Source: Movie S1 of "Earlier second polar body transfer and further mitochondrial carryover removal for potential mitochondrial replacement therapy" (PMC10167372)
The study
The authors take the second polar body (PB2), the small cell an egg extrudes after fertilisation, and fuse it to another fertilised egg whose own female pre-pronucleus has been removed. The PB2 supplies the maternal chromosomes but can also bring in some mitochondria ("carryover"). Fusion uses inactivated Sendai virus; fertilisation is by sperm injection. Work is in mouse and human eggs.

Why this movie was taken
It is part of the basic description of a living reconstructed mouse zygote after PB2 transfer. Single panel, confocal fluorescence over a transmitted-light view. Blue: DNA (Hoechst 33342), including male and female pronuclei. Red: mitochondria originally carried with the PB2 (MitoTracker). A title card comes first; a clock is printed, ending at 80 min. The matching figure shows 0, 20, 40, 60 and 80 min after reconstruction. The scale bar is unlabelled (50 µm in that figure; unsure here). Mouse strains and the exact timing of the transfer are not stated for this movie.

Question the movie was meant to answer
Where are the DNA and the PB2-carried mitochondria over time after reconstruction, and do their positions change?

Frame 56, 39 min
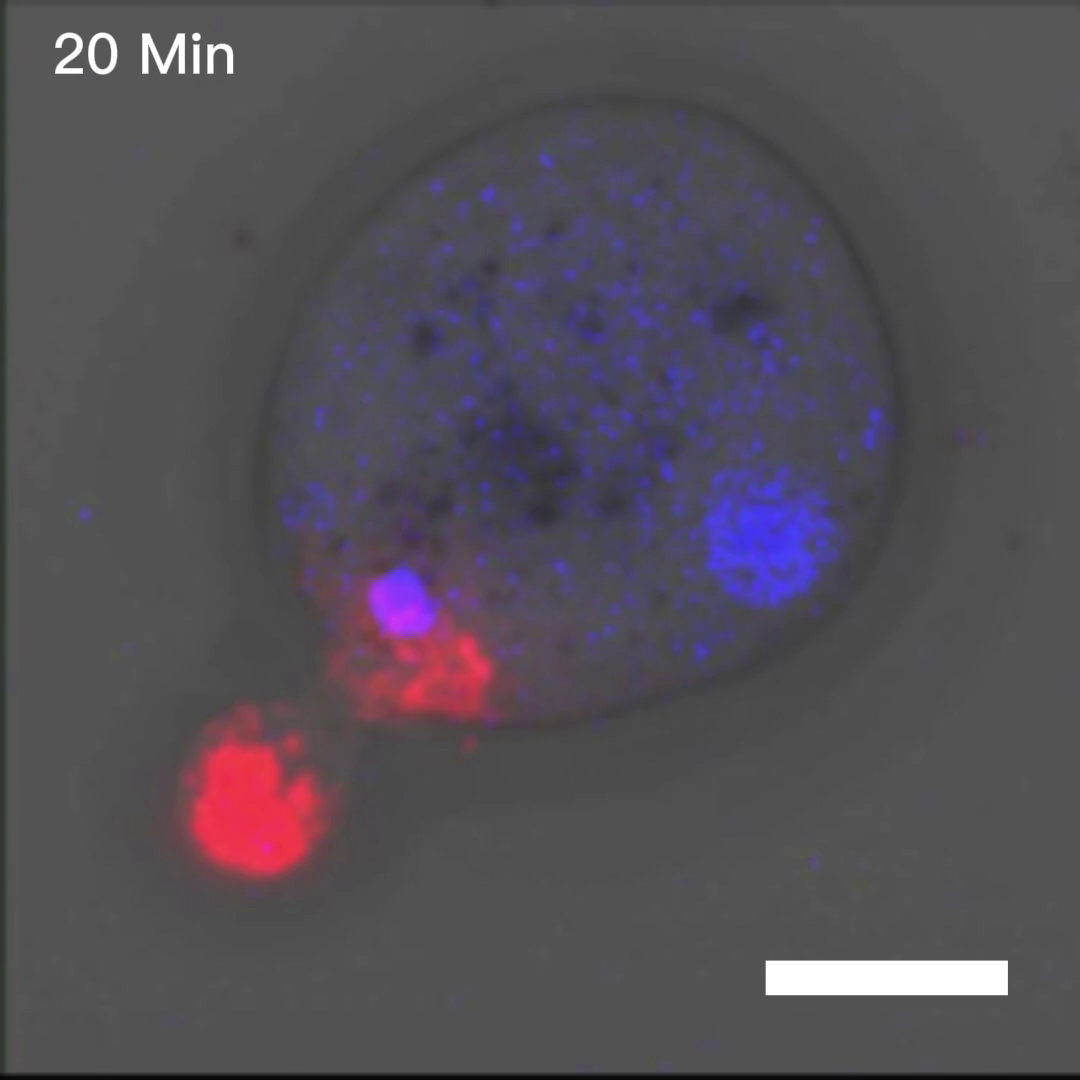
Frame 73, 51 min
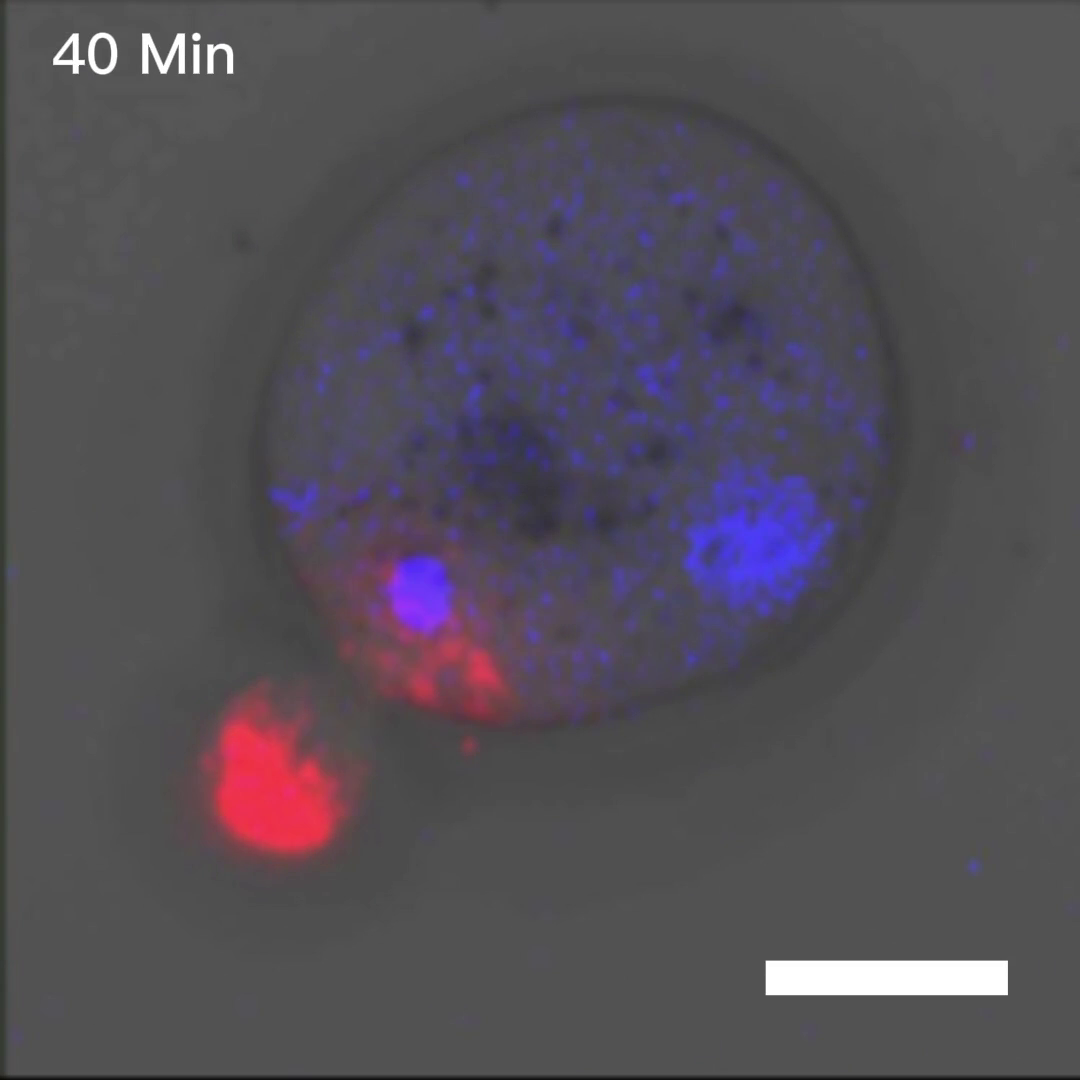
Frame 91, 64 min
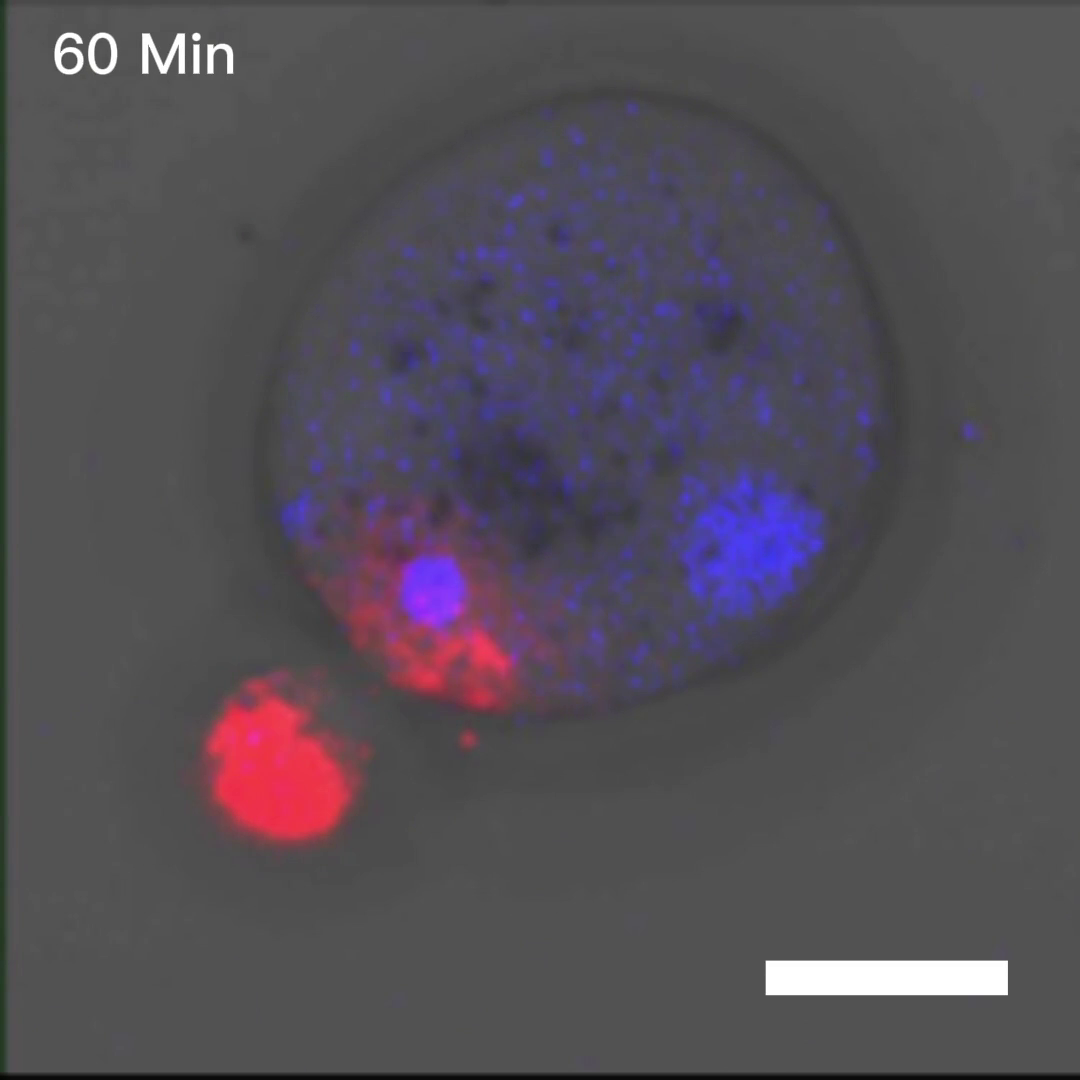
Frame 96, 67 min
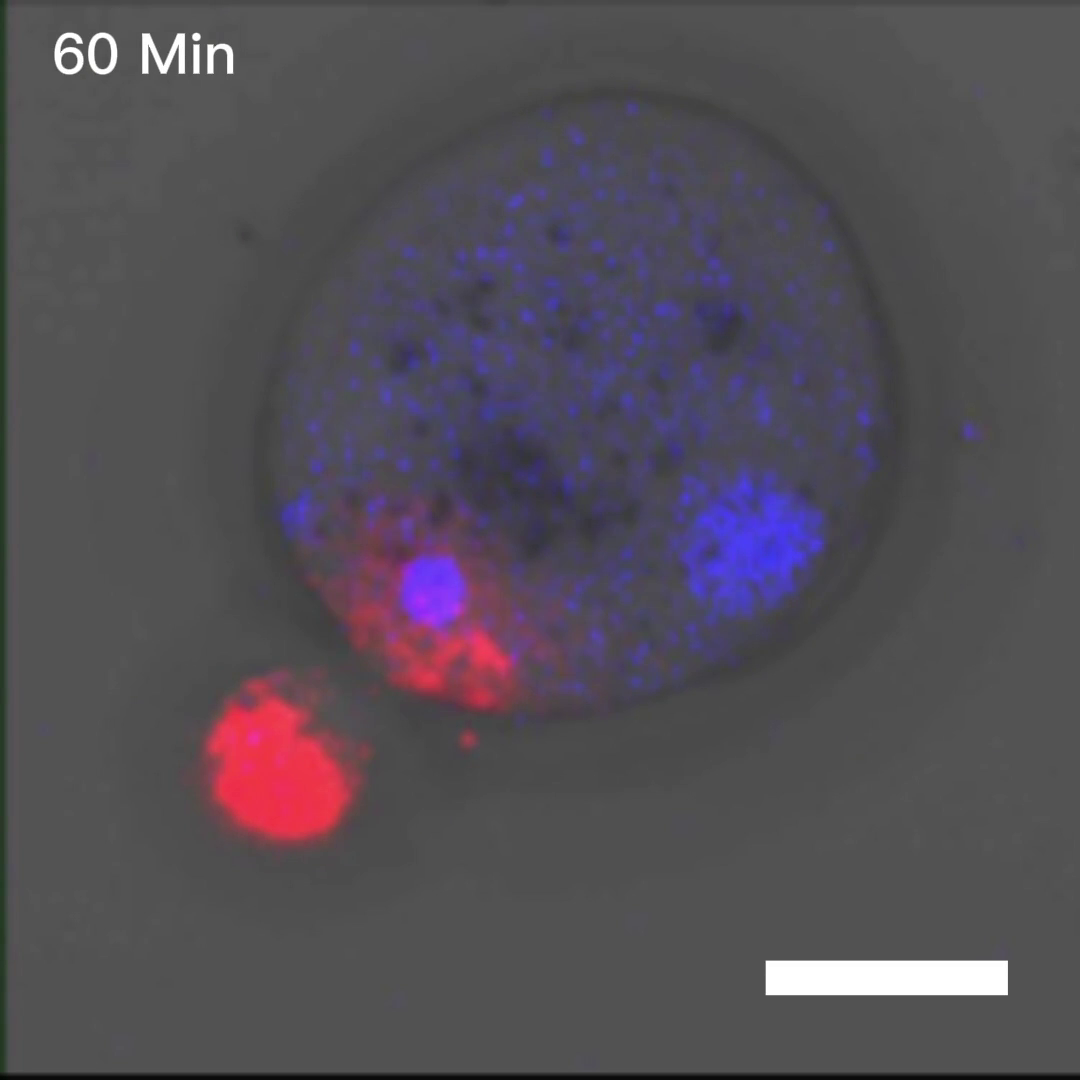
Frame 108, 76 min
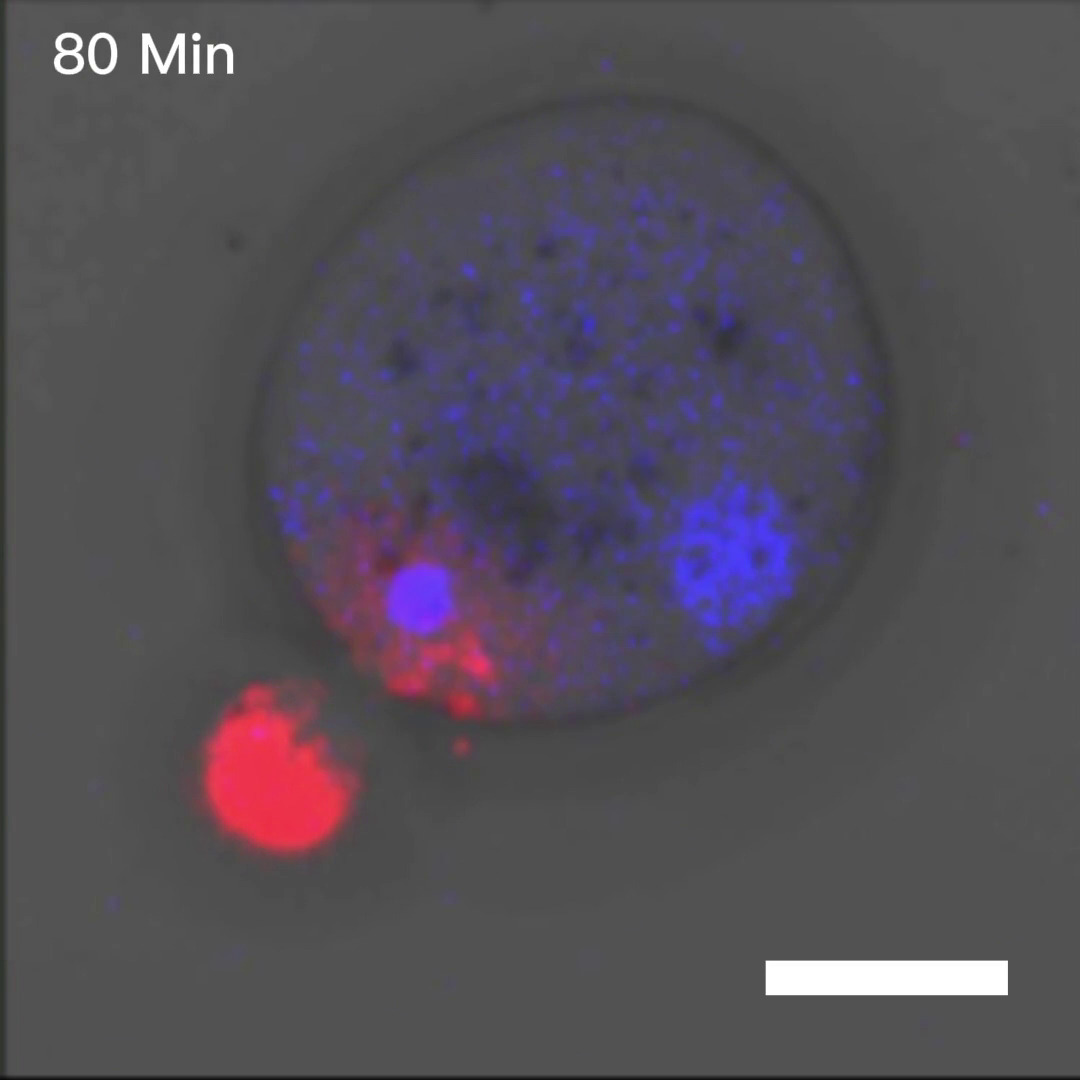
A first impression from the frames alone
Polar-body chromatin stays compact for an hour in cytoplasm where the presumed paternal chromatin opens. Seen: after absorption the Hoechst mass delivered by the polar body keeps roughly the same width (about 8 µm if the egg is 80 µm) from clock 20 to 80 min. The other mass widens and ends as an open network with gaps. Known: egg cytoplasm decondenses chromatin and assembles pronuclear envelopes, and in normal zygotes the two sets proceed on similar schedules. Inference: shared cytoplasm is not enough to synchronise them. The polar-body set may simply have started later, may still be in a telophase-like state, may be shielded by its own cytoplasm, or may find the limiting decondensation and envelope factors already taken by the paternal set. A lasting lag could affect replication timing.

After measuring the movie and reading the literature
Polar-body DNA small; sperm DNA already open
In one rebuilt mouse egg the transferred polar-body DNA stayed a small dense ball for an hour beside a larger, open cloud of sperm DNA, but that cloud was already open before the polar body fused and most of its apparent widening coincided with a brightness jump inside the egg.

The decisive controls are missing: there is one zygote, one plane, a clipped DNA signal and no normal female pronucleus on the same clock. The cause of any lag is therefore untested.

When a second polar body is fused to a fertilised egg, its chromosomes must form the female pronucleus beside a male set that has been in egg cytoplasm for longer. The first reader saw polar-body DNA stay compact while male DNA opened, and inferred that shared cytoplasm does not synchronise them.

The first half stands in 1 of 1 zygote. The movie has six distinct images. The polar-body mass measures 66 px at 20 min and 69 px at 80 min, about 8.3 and 8.7 um if the egg is 78 um. That small step exceeds the repeat difference, though slight blur may contribute. A 10% swelling would have been detected.

The second half needs correction. The male mass was already an open cloud about 12 um wide before fusion. Its largest widening, 92 to 114 px, falls between 0 and 20 min, when egg-cytoplasm blue doubles. Doubling and clipping the earlier image reproduces the later cloud, slightly overshooting. The residual body outside did not brighten, so this is specific to the egg; dye uptake, focus and rotation cannot be separated. Texture became less gappy at that step. From 20 to 80 min the male grew 9% by one measure and 3% by another, the polar-body mass about 5%. Brightness does not explain the 9%, so modest real male growth remains possible.

The simplest account is a head start. Polar-body DNA left in place is similarly small. In normal mouse zygotes the female pronucleus starts near 7 um and the male near 10 um, and both grow during migration. One hour cannot show a failure to catch up. Late or damaged polar bodies, limiting factors, shielding and dye effects remain possible and untested.

Figure 1A shows the same zygote without size measurements. Figure 5A shows one human zygote with a compact polar-body nucleus, at no stated time. The paper already reports small, incompletely unfolded female pronuclei after late transfer, and normal size after early transfer. Whether this zygote was an early or late transfer is unclear: the movie is cited under the late scheme, yet a spindle protrusion is marked. Supplementary images could not be viewed, and the other two movies carry no DNA label.

What is left as new is a pair of live size traces in one zygote. A useful test is unclipped z-stacks for several hours, beside normal zygotes aligned to polar-body extrusion.

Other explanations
1. PB2 transferred late or damaged and unfolding poorly, about 12%. For: the movie is cited in the paragraph on conventional transfer, whose PB2-derived pronuclei are often smaller. Against: the figure marks a retained spindle protrusion, used in early transfer. DNA damage was not imaged here.
2. Limiting decondensation or envelope factors taken by the male, about 5%. Untested; no transfer into an egg lacking sperm DNA.
3. Shielding by PB2 cytoplasm, about 3%. For: its mitochondria stay near the entry site. Against: red at the PB2 core fell from 221 to 110 between 0 and 80 min, though not steadily (155, 115, 128), with little size change.
4. Swelling out of plane or hidden by clipping, about 5%. For: single plane, clipped core. Against: near-round sharp outline throughout.
5. Hoechst, light or cytochalasin B slowing PB2, about 5%. Both reagents are in the protocol; effect untested.

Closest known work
Nearest: PMC10167372 (source, opened). Same: small, incompletely unfolded PB2-derived pronuclei after late transfer; normal size after early transfer. Differs: late-stage measurement, no live sizes in the first 80 min.
PMC7864974 (opened): normal live mouse zygotes; female starts smaller than male and both grow during migration. Differs: no PB2 transfer.
PMC521682 (opened): mouse IVF zygotes are not fully synchronous; histones appear on paternal DNA at late PN0/early PN1. Differs: no PB2 transfer.
PMC6101414 (opened): nucleolus precursors in ICSI and cloned mouse pronuclei. Differs: no polar-body nucleus.
PMC7492815 (opened): review of polar body transfer, citing Wang 2014 (not opened). Differs: no chromatin timing.
Left as new: only the live in-plane sizes of both DNA masses in 1 zygote over 80 min.

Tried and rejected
Clear divergence after entry: +9% male against +5% PB2 from 20 to 80 min in 1 zygote, with a repeat difference of 2-2.5% at half-maximum and 7% at another level; not decisive either way.
Male texture opening: CV falls at the brightness step, then stays flat.
Global gain change: rejected by the constant residual body and medium.
PB2 brightening like the egg: software doubling would widen it to about 73 px; it measured 66 px, so it did not, or compaction offset it.
50 um bar: rejected on egg size.
Other movies: no DNA label.
Ten searches found no live timing of PB2 chromatin after transfer; open titles and abstracts only.

